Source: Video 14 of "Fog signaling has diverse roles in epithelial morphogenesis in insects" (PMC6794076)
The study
The authors reduce components of the Fog signalling pathway (a secreted ligand, its receptor and a G protein subunit) by RNAi in embryos of the beetle Tribolium castaneum, and film or stain them to test what the pathway does in early development.

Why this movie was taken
It is part of the tests on the serosa, an extraembryonic cell layer that spreads over the egg surface. The embryo is a weak (partial) Tc-fog knockdown, made by injecting Tc-fog dsRNA into the egg. It transiently expresses GAP43-YFP from injected mRNA, which marks cell membranes (green). Centre: maximum intensity projection of one egg hemisphere, anterior left, ventral down. Left: transverse section near the anterior pole. Right: transverse section near the posterior pole. Bottom: sagittal section along the middle of the egg. No clock or scale bar is visible; the methods give 2 to 10 min between time points for such confocal movies, at 25–32°C.

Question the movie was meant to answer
How do the shape and thickness of the surface cells change over time across the egg when Tc-fog is reduced?

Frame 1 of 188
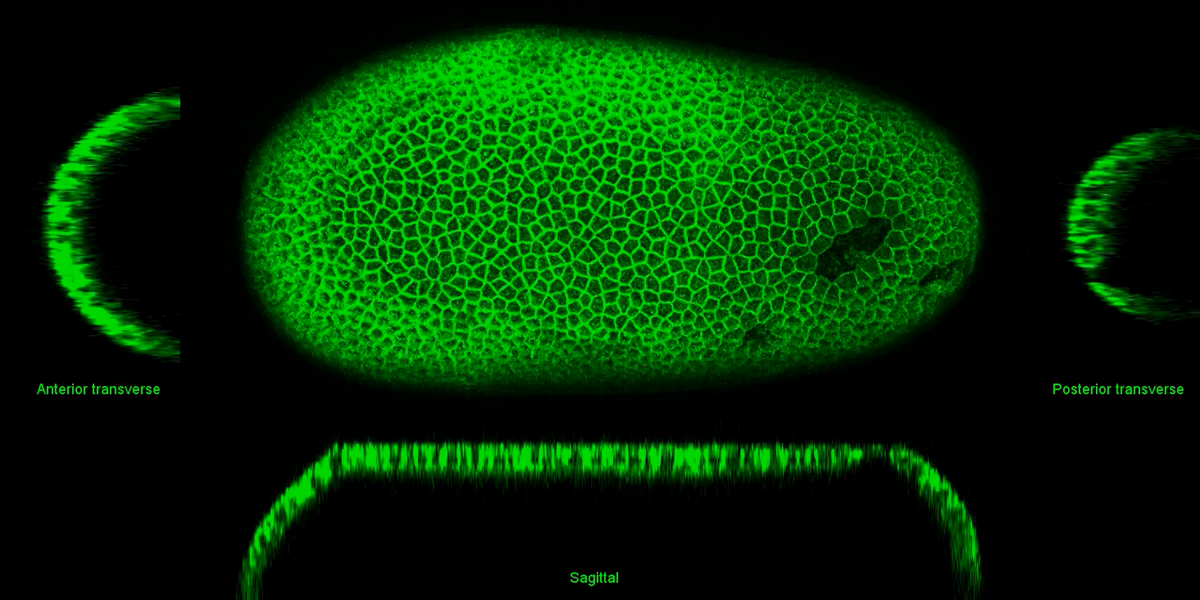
The egg is at the blastoderm stage: a single sheet of cells encloses the yolk, and serosa and embryo cannot yet be told apart by shape. GAP43-YFP outlines tightly packed polygons from pole to pole. In section their lateral membranes run deep, so the cells are taller than wide, between cuboidal and columnar, and of similar height anteriorly and posteriorly.

In normal *Tribolium* development, anterior-dorsal cells become serosa and change from cuboidal to squamous, spreading over the egg, while the embryonic ectoderm condenses ventrally and changes from cuboidal to columnar [PMC6047830]; the posterior folds inward and the germ rudiment is eventually covered. Fog is a secreted ligand; in *Drosophila* it acts through G-protein-coupled receptors and the Gα subunit Concertina to activate myosin contraction at the apical cell surface. The test here is whether serosal cells still thin and spread, and with what timing and pattern, when Fog is only partly reduced.

The sheet is already incomplete: cell outlines are missing from a few patches in the posterior half, and both the sagittal and posterior sections show gaps in the epithelium. These cells probably failed to form or were lost, perhaps because reduced Fog weakened cellularisation, but injection damage could also explain it. Uneven brightness may reflect the distribution of injected mRNA, so shape and height are the safer readouts.

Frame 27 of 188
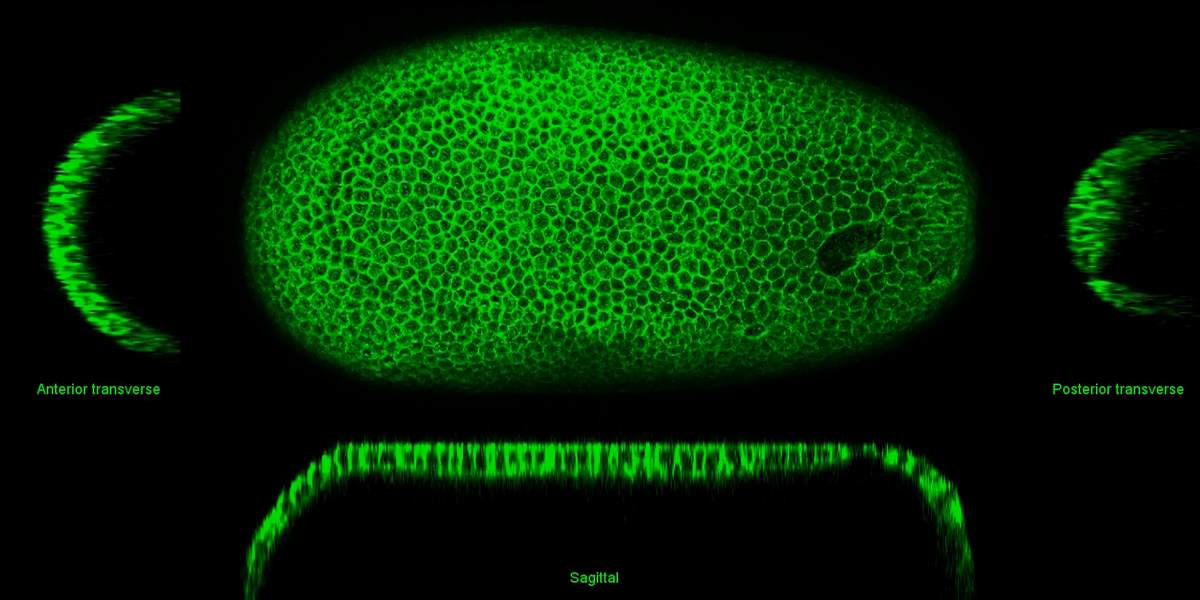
Cells of the prospective germ rudiment appear to be preparing to divide, while no squamous serosa has appeared. Central cells have become slightly taller and more closely packed, and late in the interval several round up into circular outlines, probably as they enter mitosis. Anterior cells keep their polygonal outlines, apical size and height, so serosal flattening has not visibly begun. Cells around the large posterior gap keep broad apices and thin toward its edge in the sagittal section.

At the posterior pole, cells have elongated along the anterior–posterior axis and the tissue has drawn slightly away from the end of the egg. This probably reflects pulling by tissue beginning to condense or fold near the pole, although no fold is yet resolved and foreshortening exaggerates the narrow shapes.

The gaps in the epithelium are also shrinking: after a brief slight widening, the largest contracts to about two-thirds of its starting area, the ventral one almost closes, and the polar one narrows. Smooth stretches of rim suggest tension, perhaps from an actomyosin cable, aided by neighbours spreading. Some contractility therefore probably persists in this weak knockdown, though myosin is not labelled.

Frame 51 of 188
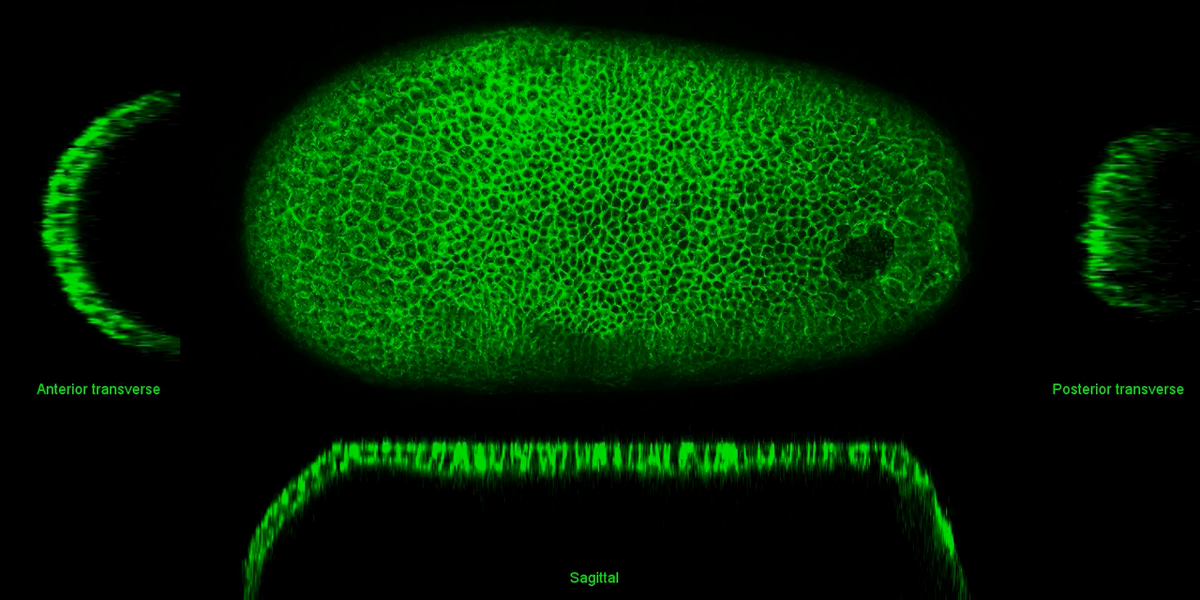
A wave of cell division now separates the two tissues: central and posterior cells round up and divide, while anterior cells do not. Large circular cells sit beside pairs of small daughters, so division is asynchronous. Across the interval, cell number in a central patch rises about 1.6-fold and median apical area falls by about 40%, while anterior number and size barely change. Division therefore explains most of the new crowding in the prospective germ rudiment; condensation may add to it. The undivided anterior cells are the prospective serosa, a tissue known not to proliferate as it spreads [PMC7645651]. They have become slightly shorter in section, probably early thinning, but are far from squamous. Cells anterior to the large gap have changed from broad and low to columnar.

Near the pole, cells first stretch toward it, then arrange in arcs around a crease. Late in the interval the convex surface flattens in the posterior section, consistent with the start of infolding, so weak Fog reduction has not abolished posterior bending. The gap moves poleward with the tissue.

The small ventral gap closes. The large one shrinks to about half its starting area, then widens and rounds up as the pole flattens, so pulling by the bending tissue probably overcomes whatever was closing it.

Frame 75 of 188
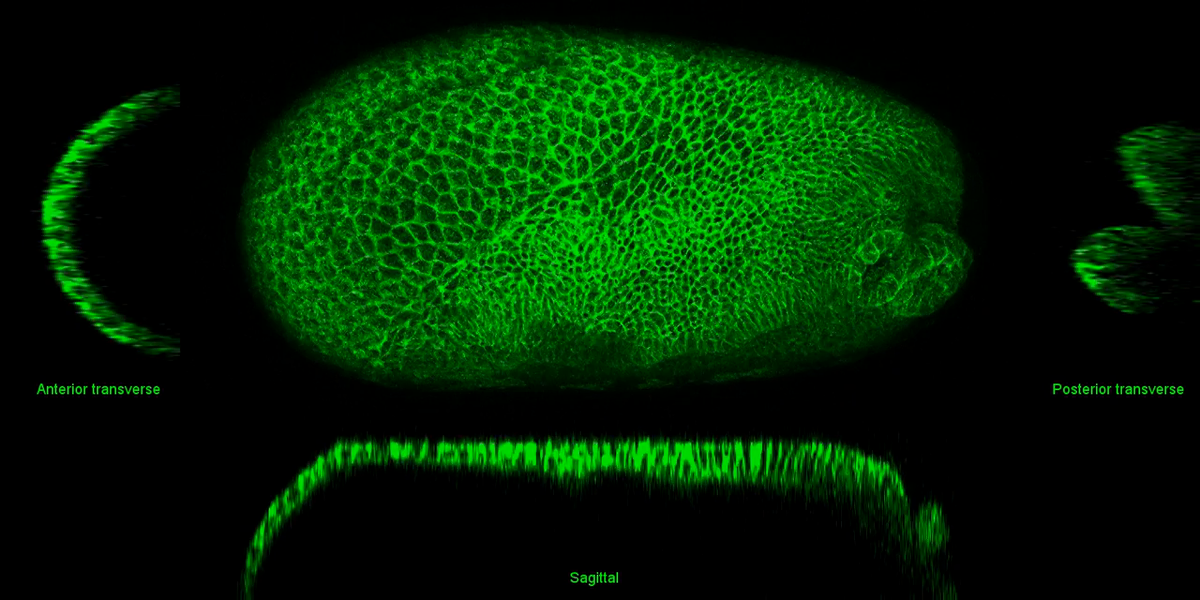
The prospective serosa and germ rudiment are now clearly distinct, separated by an oblique boundary running from anterior-ventral to more posterior-dorsal. Anterior-dorsal cells have widened, and wide apices reach progressively farther back along the dorsal side. In section, the anterior sheet thins to roughly cuboidal, so serosal differentiation proceeds but is not yet squamous. Some cells along the boundary are stretched and aligned with it, suggesting tension between the expanding and condensing tissues.

Germ-rudiment cells stay small and crowded, and the tallest cells in the sagittal section shift posteriorly. Ventral-flank cells narrow along the anterior–posterior axis, probably as tissue converges and condenses. At the pole, the shallow dent deepens into a cleft separating two lobes, confirming infolding. Residual Fog, or Fog-independent forces, may drive it.

The large gap narrows again, to a slit, while its rim cells round up and bulge, so compression by tissue moving into the fold may explain this better than active healing.

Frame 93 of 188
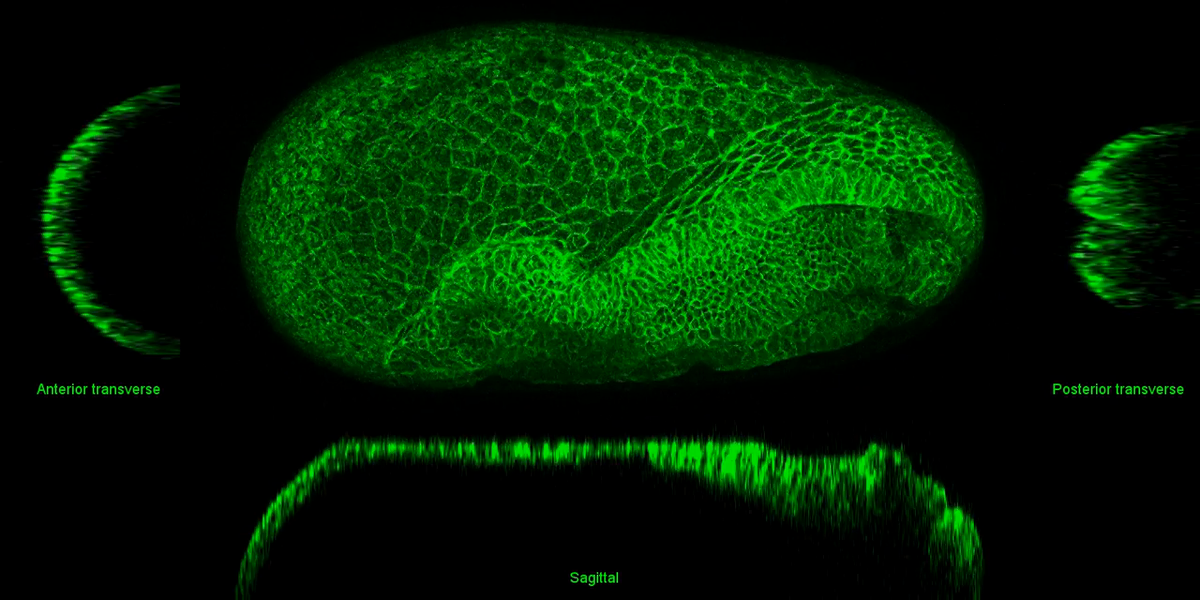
The posterior amniotic fold is now forming and advancing over the germ rudiment, so weak Fog reduction has not blocked this step. Change is modest at first; then the dorsal lobe swings over the pole, refilling the egg's end and turning the open cleft into a crescent-shaped slit. Cells along its rim elongate across it, probably prospective amnion stretching as the tissue bends. Stretched serosal cells follow them around the dorsal-posterior side, so serosal spreading and folding look mechanically coupled, though which one drives the other is unclear.

Anterior-dorsal cells widen further and thin in section to low cuboidal or flatter, ending abruptly against thick germ-rudiment tissue. The boundary sharpens and kinks, with the anterior bulge probably a head lobe. Continued flattening shows the serosal shape change is not abolished; delay cannot be judged without a control.

The epithelial gap did not stay a slit: it reopens, then lies beside the advancing rim, weakening my compression-closure reading.

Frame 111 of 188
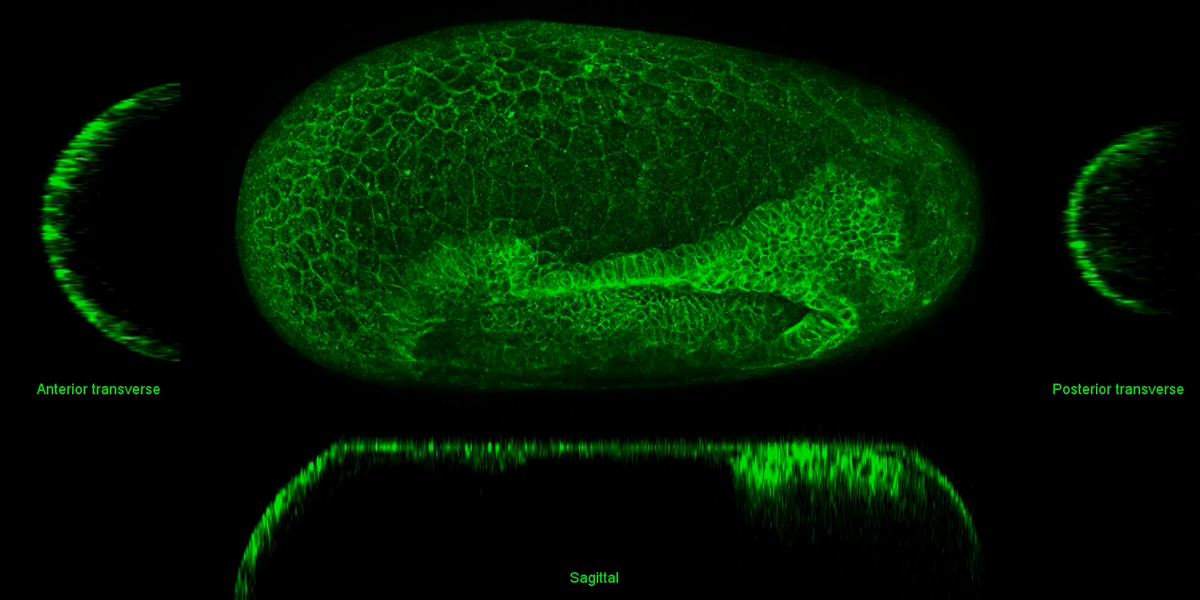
The posterior amniotic fold now sweeps over the pole and then forward along the ventral side, drawing serosa behind it. By mid-interval its rim has turned the corner, and the opening onto the germ rudiment becomes an elongated serosal window that narrows from behind. The old epithelial gap vanishes beneath the fold, so healing can no longer be judged.

The posterior serosa becomes squamous: the posterior section changes from thick, paired lobes to one thin arc, and cell outlines there are broad and faint. Small, crowded cells remain visible dorsally, probably germ-rudiment or amnion tissue seen through the serosa, since the sagittal section shows thick tissue meeting the thin sheet. An anterior fold also deepens around the head, with stretched cells beside it.

Thinning is uneven. Cells near the anterior pole widen but stay thicker than posterior serosa. The spreading sheet may therefore be stretched most near the advancing fold, while reduced Fog could slow anterior flattening; a control is needed.

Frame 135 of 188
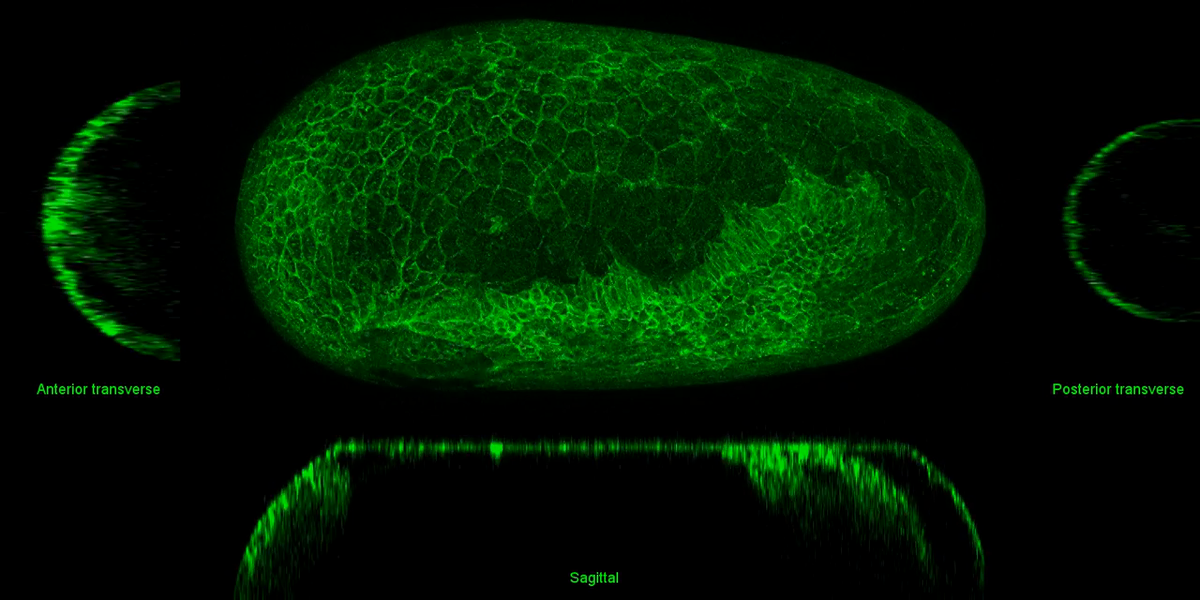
The serosa is closing over the germ rudiment, so weak Fog reduction has not stopped its spreading. The posterior amniotic fold's rim advances steadily forward, shrinking the serosal window to a remnant near the head. By the end, stretched serosal cells converge on an anterior-ventral point, suggesting tension around the closing rim, although final closure may lie out of view.

Central and posterior serosal cells enlarge into broad polygons. At the posterior pole, the sagittal section now separates a thin outer arc from thick tissue beneath, supporting the earlier reading that the crowded cells are germ rudiment or amnion under serosa. The embryo's dorsal edge draws out a thin strand that later disappears, perhaps a transient attachment to yolk or serosa.

Anterior serosal cells remain smaller and thicker than posterior ones, so thinning is still uneven. Some anterior thickening in section comes and goes as the embryo shifts up and down the flank, and probably reflects the underlying head rather than serosal cell height.

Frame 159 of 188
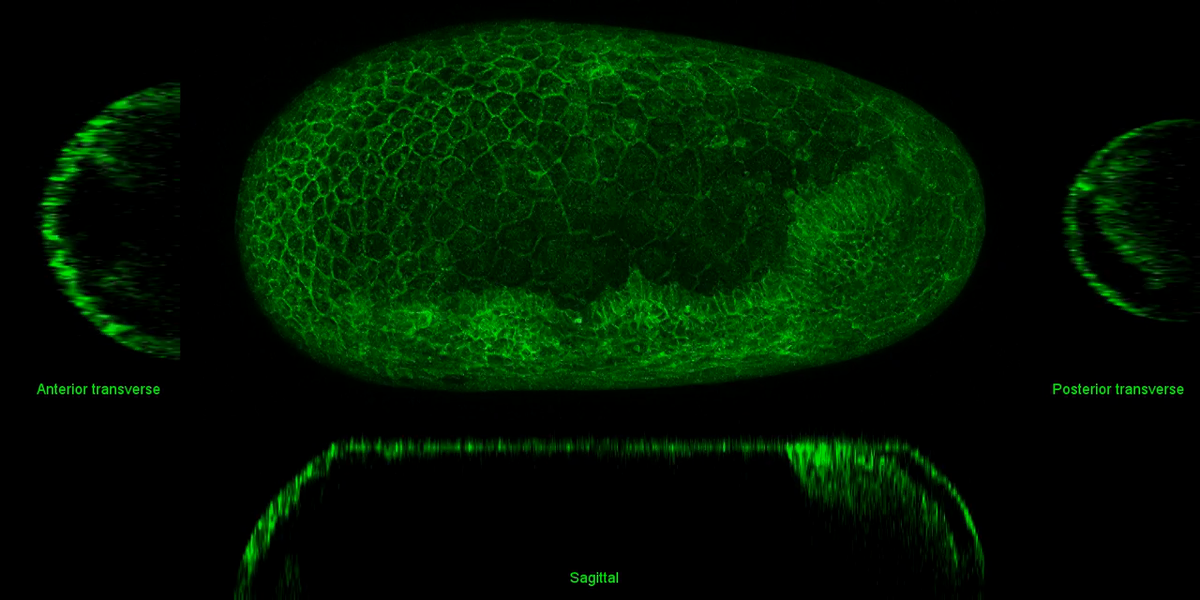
The serosa now appears to have finished, or nearly finished, enclosing the embryo, so weak Fog reduction still permits spreading and probably closure. Stretched cells first converge on the anterior-ventral focus; the focus then fades, and polygonal serosal cells cover that region. This suggests tension relaxed after the window sealed, although the final fusion may have turned out of view.

The embryo is separating from the serosa and moving beneath it. Anteriorly, thick head tissue splits from the outer sheet in sagittal section and then leaves that plane, confirming that it exaggerated the earlier serosal thickness. Posteriorly, inner tissue enters the transverse section and approaches the thin serosa, while thick germ-band tissue shifts toward the pole, perhaps through extension or whole-embryo movement. The scalloped embryonic edge rises and falls along the flank, with transient peaks suggesting local tethering or yolk contractions.

Even alone in section, anterior serosa remains thicker and its cells smaller than centrally, so the uneven flattening persists after spreading.

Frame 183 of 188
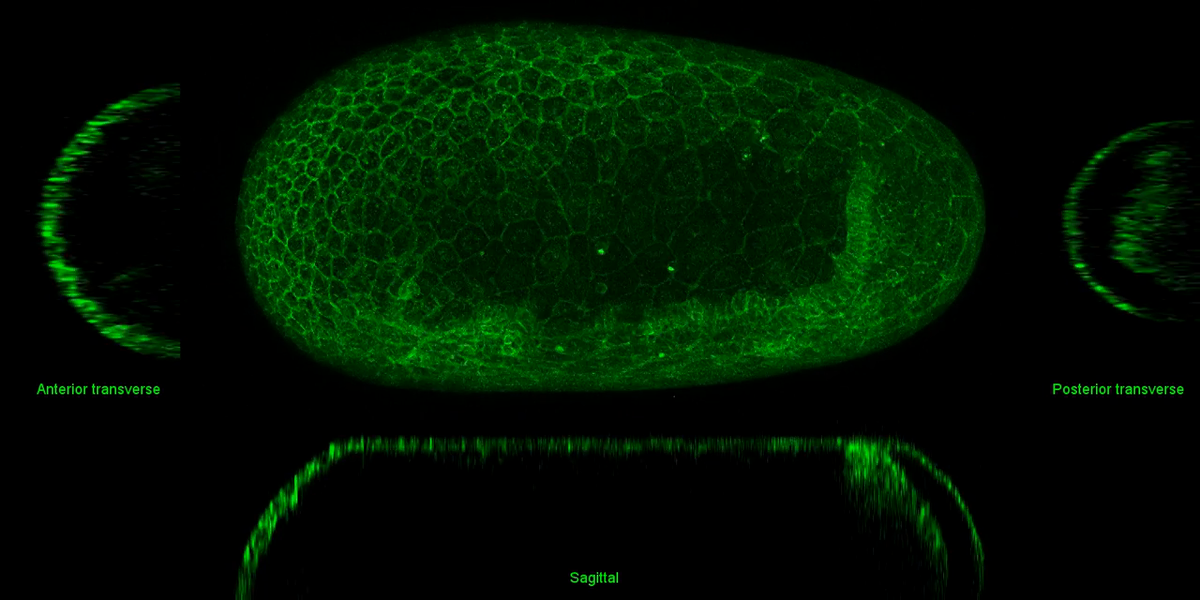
The serosa has largely settled, while the embryo shifts to and fro beneath it. Posterior germ-band tissue first moves poleward and presses against the serosa, nearly closing the space between them, then withdraws so that the space reopens wider than before. Meanwhile its broad dorsal patch tilts, then narrows to a transverse strip, and in sagittal section it slopes inward. The posterior section shows the same sequence: inner tissue lies close to the serosa, retreats into the interior, then partly returns as a compact mass, so contact is temporary. Faint head tissue also enters and leaves the anterior sections. Movement in both directions at both ends suggests the whole embryo is rocking, probably with yolk contractions, although germ-band extension or bending at the pole could contribute. The narrowing of the patch may reflect tissue tilting away from the surface as much as cells converging.

The ventral embryonic edge drops and its peaks flatten, then it rises slightly, as expected if local attachments or yolk forces were temporary.

Central serosal cells remain very broad and keep recognisable junctions as the embryo slides below, which suggests little rearrangement. Anterior cells stay smaller and thicker, even where inner tissue has nearly left the section. Uneven flattening thus looks persistent rather than a brief lag, though attributing it to reduced Fog needs a control.

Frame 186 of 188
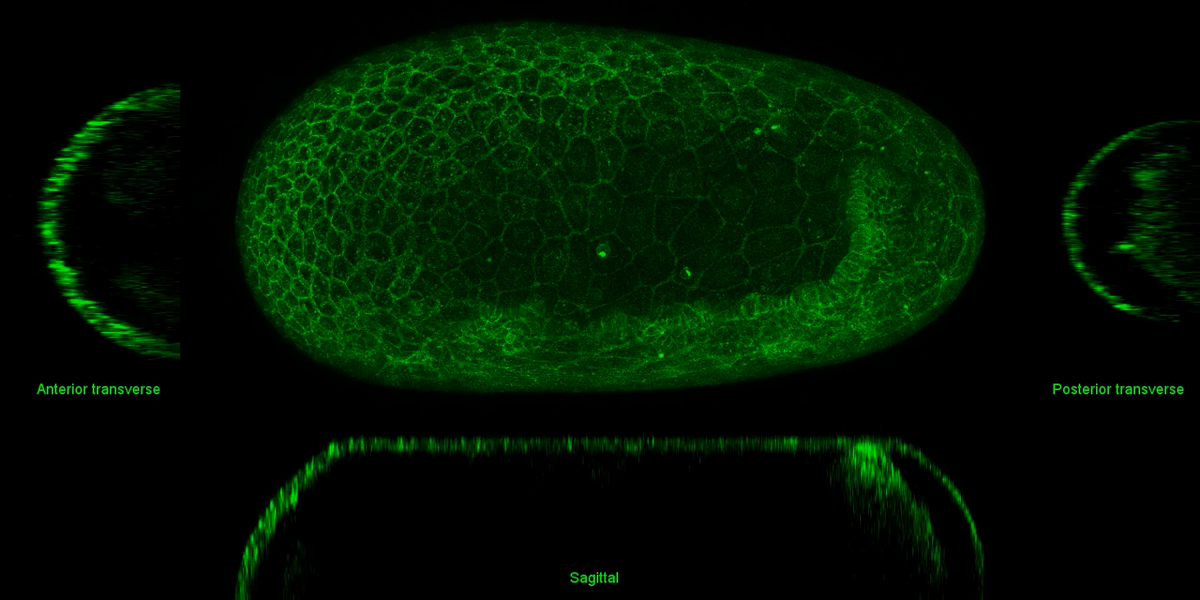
The serosa holds its final arrangement while the embryo makes another small movement beneath it, within a single time step. Central serosal cells keep the same neighbours and broad polygonal outlines, and the anterior cells remain smaller and thicker, so the uneven flattening still shows no sign of resolving. Whether reduced Fog causes it needs a control.

At the posterior end, the transverse strip of germ-band tissue widens slightly and now curves smoothly into the ventral flank, making one continuous embryonic margin. In posterior section, most of the inner tissue becomes more diffuse and sits deeper, apart from one spur that still reaches toward the serosa, which stays a thin arc. Faint inner tissue strengthens in the anterior section. Such quick, small shifts at both ends fit the embryo tilting or sliding, perhaps with yolk contractions, better than new growth. The wider strip therefore supports the earlier view that its narrowing was partly tilt, not just cell convergence.

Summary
A blastoderm of cells somewhat taller than wide divides into a serosa that flattens and spreads and a germ rudiment that condenses, folds and is covered. At frame 1, all surface cells are similarly tall, and gaps interrupt the posterior sheet. Between about frames 28 and 46, central and posterior cells round up and divide while anterior cells do not, so the germ rudiment becomes crowded and the undivided serosa keeps wide apices. By frame 51 anterior cells have shortened slightly and the posterior pole begins to bend inward. By frame 75, an oblique boundary separates widening anterior-dorsal cells from the germ rudiment. The posterior amniotic fold forms around frame 93 and moves ventrally by frame 111, drawing thin serosa over the pole. The serosal window narrows by frame 135 and is probably closed by frame 159, although fusion may be out of view. The embryo then shifts to and fro beneath a stable serosa until frame 186. Weak Fog reduction therefore permits folding and spreading, perhaps driven by residual Fog or Fog-independent forces. Each time point is repeated about three times, so the 188 frames hold only 63 time points; at 2 to 10 min each, the movie spans roughly 2 to 10 h.

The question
The movie largely answers this for one embryo. The cells start uniformly tall (frame 1). Anterior cells thin slightly by frame 51, to roughly cuboidal by frame 75, and further by frame 93. By frame 111, central and posterior serosal cells are broad and squamous, forming a thin arc in the posterior section, whereas cells toward the anterior pole are smaller and thicker. That difference persists in frames 159 and 186, after spreading, so flattening is uneven rather than merely late. Underlying head tissue exaggerated anterior thickness at times, but the difference remains where the serosa is seen alone. In a wild-type embryo from the same study (Video 10), seen from the side after its window closes, anterior serosal cells are also somewhat smaller than central ones, but look clearly larger, relative to the egg, than in this knockdown; central cells are similar in both. Some unevenness is therefore normal, and reduced Fog probably exaggerates it by impairing anterior flattening. With one embryo of each, and no section through the wild-type pole, this remains an inference.

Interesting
1. A large posterior gap shrinks to about half its area by frame 45, widens as the pole bends, narrows to a slit by frame 75, partly reopens, then disappears under the fold. Bending may tolerate local loss of continuity. I am confident about the gap, but not its cause or whether it heals. Strong knockdowns of this pathway in the same study have larger gaps, which favours faulty cellularisation, but a wild-type egg there also has a small posterior one. Buffer-injected controls, laser wounds and labelled myosin could test this.

2. Serosal cells are broadest centrally and posteriorly, nearer the path of the advancing fold. Pulling by the fold may flatten cells where their own shape change is weak. In wild type, by contrast, the reported gradient runs from large dorsal cells to smaller ones near the window [PMC7645651]. The pattern is clear, but the mechanism is a guess. Laser cuts along the anterior–posterior axis, or blocking the fold, could test it, and cell counts would show whether anterior cells are also more numerous.

3. The embryo's margin is scalloped at frame 159 and smoother by frame 186, while posterior tissue touches the serosa and withdraws and the serosa above looks stable. Transient attachments to yolk or serosa, or yolk contractions, could pull the margin into peaks and rock the embryo. I am moderately sure of the change and unsure of its cause. Imaging labelled yolk membranes and actomyosin, and cutting at peaks, could distinguish these.

